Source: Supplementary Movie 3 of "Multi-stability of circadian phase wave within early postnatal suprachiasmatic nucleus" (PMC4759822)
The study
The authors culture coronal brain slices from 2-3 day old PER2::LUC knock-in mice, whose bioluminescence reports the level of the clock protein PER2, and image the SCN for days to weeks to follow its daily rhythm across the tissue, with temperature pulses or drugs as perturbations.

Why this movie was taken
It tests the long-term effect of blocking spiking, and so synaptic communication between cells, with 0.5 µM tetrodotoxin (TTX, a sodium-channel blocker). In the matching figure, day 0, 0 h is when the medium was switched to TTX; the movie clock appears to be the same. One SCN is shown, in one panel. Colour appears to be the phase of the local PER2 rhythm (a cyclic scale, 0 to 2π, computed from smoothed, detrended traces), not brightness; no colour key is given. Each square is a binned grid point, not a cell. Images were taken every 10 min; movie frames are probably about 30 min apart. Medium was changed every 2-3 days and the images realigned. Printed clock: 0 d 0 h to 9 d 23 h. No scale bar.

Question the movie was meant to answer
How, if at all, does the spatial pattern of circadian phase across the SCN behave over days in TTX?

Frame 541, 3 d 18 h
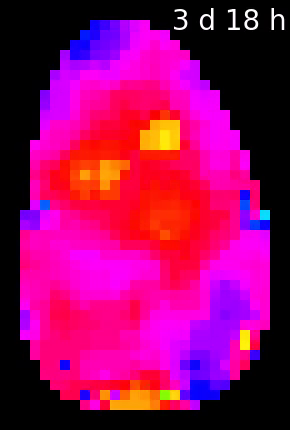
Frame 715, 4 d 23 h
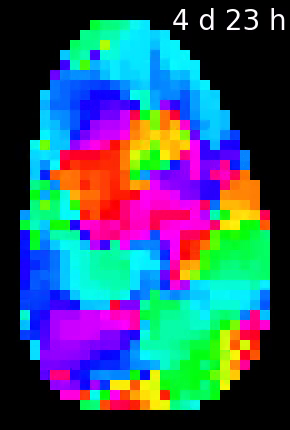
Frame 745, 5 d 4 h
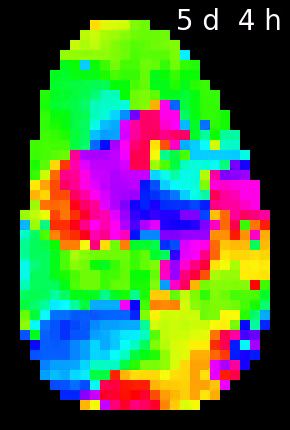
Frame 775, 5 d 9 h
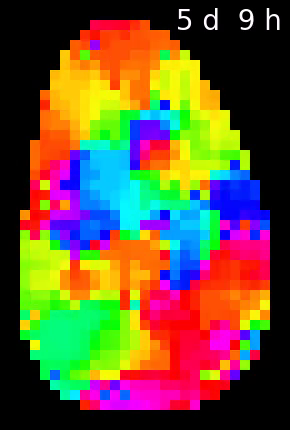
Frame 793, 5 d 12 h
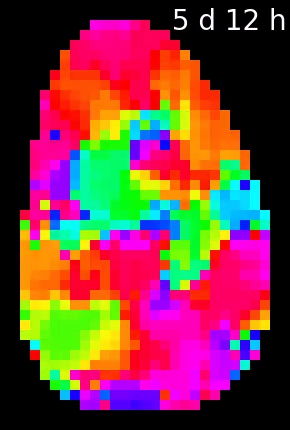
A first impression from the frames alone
The dominant PER2 rhythm outside the core seems to speed up from about 24 h to about 21-22.5 h when the phase map collapses, then slows again. Seen: from 0 d 13 h to 3 d 17 h the wide end and tip complete a little over three cycles in 75 h, a period near 24 h. At 4 d 13 h, 5 d 10 h, 6 d 6 h and 7 d 3 h, each about 20.5 h apart, much of the wide end returns to nearly the same phase each time. That implies roughly 21-22 h there and about 22.5 h at the tip. The next step, 7 d 3 h to 7 d 23 h, falls short by several hours, so the fast rate does not last. The notes give regional rates for one day (3 d 23 h to 4 d 23 h) but not this multi-day change in the majority rhythm. Inference: coupling to a slow core may have held the faster margin near 24 h until that influence decayed, so its shorter intrinsic period appeared. Phase shifts at medium changes or detrending of weak rhythms could also do it. Periods were read by eye, assuming a standard hue scale.

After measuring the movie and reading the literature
Clock speed-up under nerve block is largely stepwise
In one mouse brain-clock slice with nerve firing blocked, most grid points outside the core appear to run faster after day 3.5, but about half or more of the average change comes from brief fast steps, the largest shared with the core, and the colour-coded movie cannot show whether these are real clock changes or effects of medium changes and data filtering.

The SCN keeps time as a coupled tissue, and TTX removes the spike-borne part of the coupling. The reader proposed that tissue outside the core speeds up from 24 to about 21-22.5 h as the phase map collapses, then slows. The tests that would settle this, raw luminescence peaks, logged medium changes and a vehicle slice, cannot be run. There is one TTX slice.

What is seen: the wide end does return to nearly the same mean phase at 20.5 h spacing, although it is only partly coherent. Net period outside the core falls from 23.8 h (10-86 h) to 22.5 h (86-216 h), in 279 of 365 grid points and in 129 of the 132 that never slip. It does not then settle at 24 h: one slow cycle (24.5 h) is followed by fast ones (21.9 h).

The change is partly stepwise. Two episodes, at 0-9 h and 135-147 h, run near a 19 h rate in nearly all outer points and in most central-core points (365/365 and 173/173; 339/365 and 129/173). The first begins at the switch to TTX medium. Three weaker candidates would make the spacing about two days, matching the stated 2-3 day medium changes. I infer that medium changes are involved; this is not shown. Against it, coherence rises at only two of the four later episodes, one weak candidate misses most of the core, and a further episode at 213-221 h is off the pattern. Simulated constant clocks with brightness steps, put through the described filter, reproduce coherence rebounds and the slow-then-fast swing, but usually not the size of the 135-147 h step.

With the episodes removed, the outer change shrinks to 24.2 to 23.5 h and 230 of 365 points (110 of 132 slip-free). If the slow cycle is also left out, it is 24.2 to 22.9 h. So a modest lasting shortening is plausible, not established. Noise through the filter can mimic some of it. The idea of a slow core restraining a fast margin is untested: the core reads slower or faster depending on the points counted. TTX-free movies swing as widely, but had temperature pulses.

The paper plots the overall shortening (Fig. 4d) and discusses only the broadening. The nearest other paper opened found larger Per2 shifts to medium exchange in TTX, but longer periods afterwards. What remains new is timing detail in one slice, chiefly a caution about reading period from filtered phase maps.

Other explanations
(a) Release from a slow core (the reader's reading), about 0.2 as main cause. For: 14 slip-free central-core points run at 25.3 h while slip-free outer points run at 22.5 h. Against: only 5 of 14 against 129 of 132 sped up, but 100 of 173 core points as a whole also sped up; the biggest fast episode includes 129 of 173 core points; published control intervals centre near 25.3 h before TTX, so shortening may begin at the switch in the whole slice.
(b) Filter bias as rhythms weaken, about 0.2 as the whole cause. For: pure white noise and random walk give intervals of 17.8 and 21.3 h. Against: at moderate scatter the bias is only about 0.3-0.5 h; amplitude cannot be read from the movie, so not excluded.
(c) True resetting by fresh medium versus a filter artefact: not separable here. Medium exchange in TTX gave larger Per2 shifts in adult slices (4.23 vs 2.94 h, PMC6170461), but neonatal Per2 showed none without TTX.
(d) Lost time between image stacks: change itself took under 5 min; phase-dependent change at 187-200 h argues against it as the only cause.

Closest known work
Nearest: PMC4759822 (source, opened). Same slice; Fig. 4d already shows shorter and broader intervals in TTX. Left as new: only the timing (step-like) and the point-by-point count.
PMC6170461 (opened at passages): mouse SCN slices; in adult slices TTX enlarged Per2 shifts to medium exchange, and period LENGTHENED afterwards (Per2 by 1.30 h). Same two treatments, opposite sign of period change, adult, 200 nM TTX.
PMC9578605 (opened at passages): rat SCN, forskolin reveals short- and long-period regions, VIP core partly in the long-period region. Same idea of regional periods; different drug and species.
PMC10465001 (abstract only): regional pacesetting, not TTX.

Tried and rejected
A 21 h rhythm that then settles back to 24 h: rejected; one slow cycle is followed by fast ones. An outer-only change at 135-147 h: rejected, 129 of 173 central-core points share it. My own earlier claim that the core stays near 24.5 h: withdrawn, it changes with the points counted. My earlier claim that coherence recovers with the episodes: narrowed to 2 of 4. Waveform-dependent speed: fitted out, episodes remain. Uniform time gap at all episodes: phase-change plots not flat, though coverage of phase is narrow in several. Intervals confined to short windows are biased short, so net cycles were preferred.

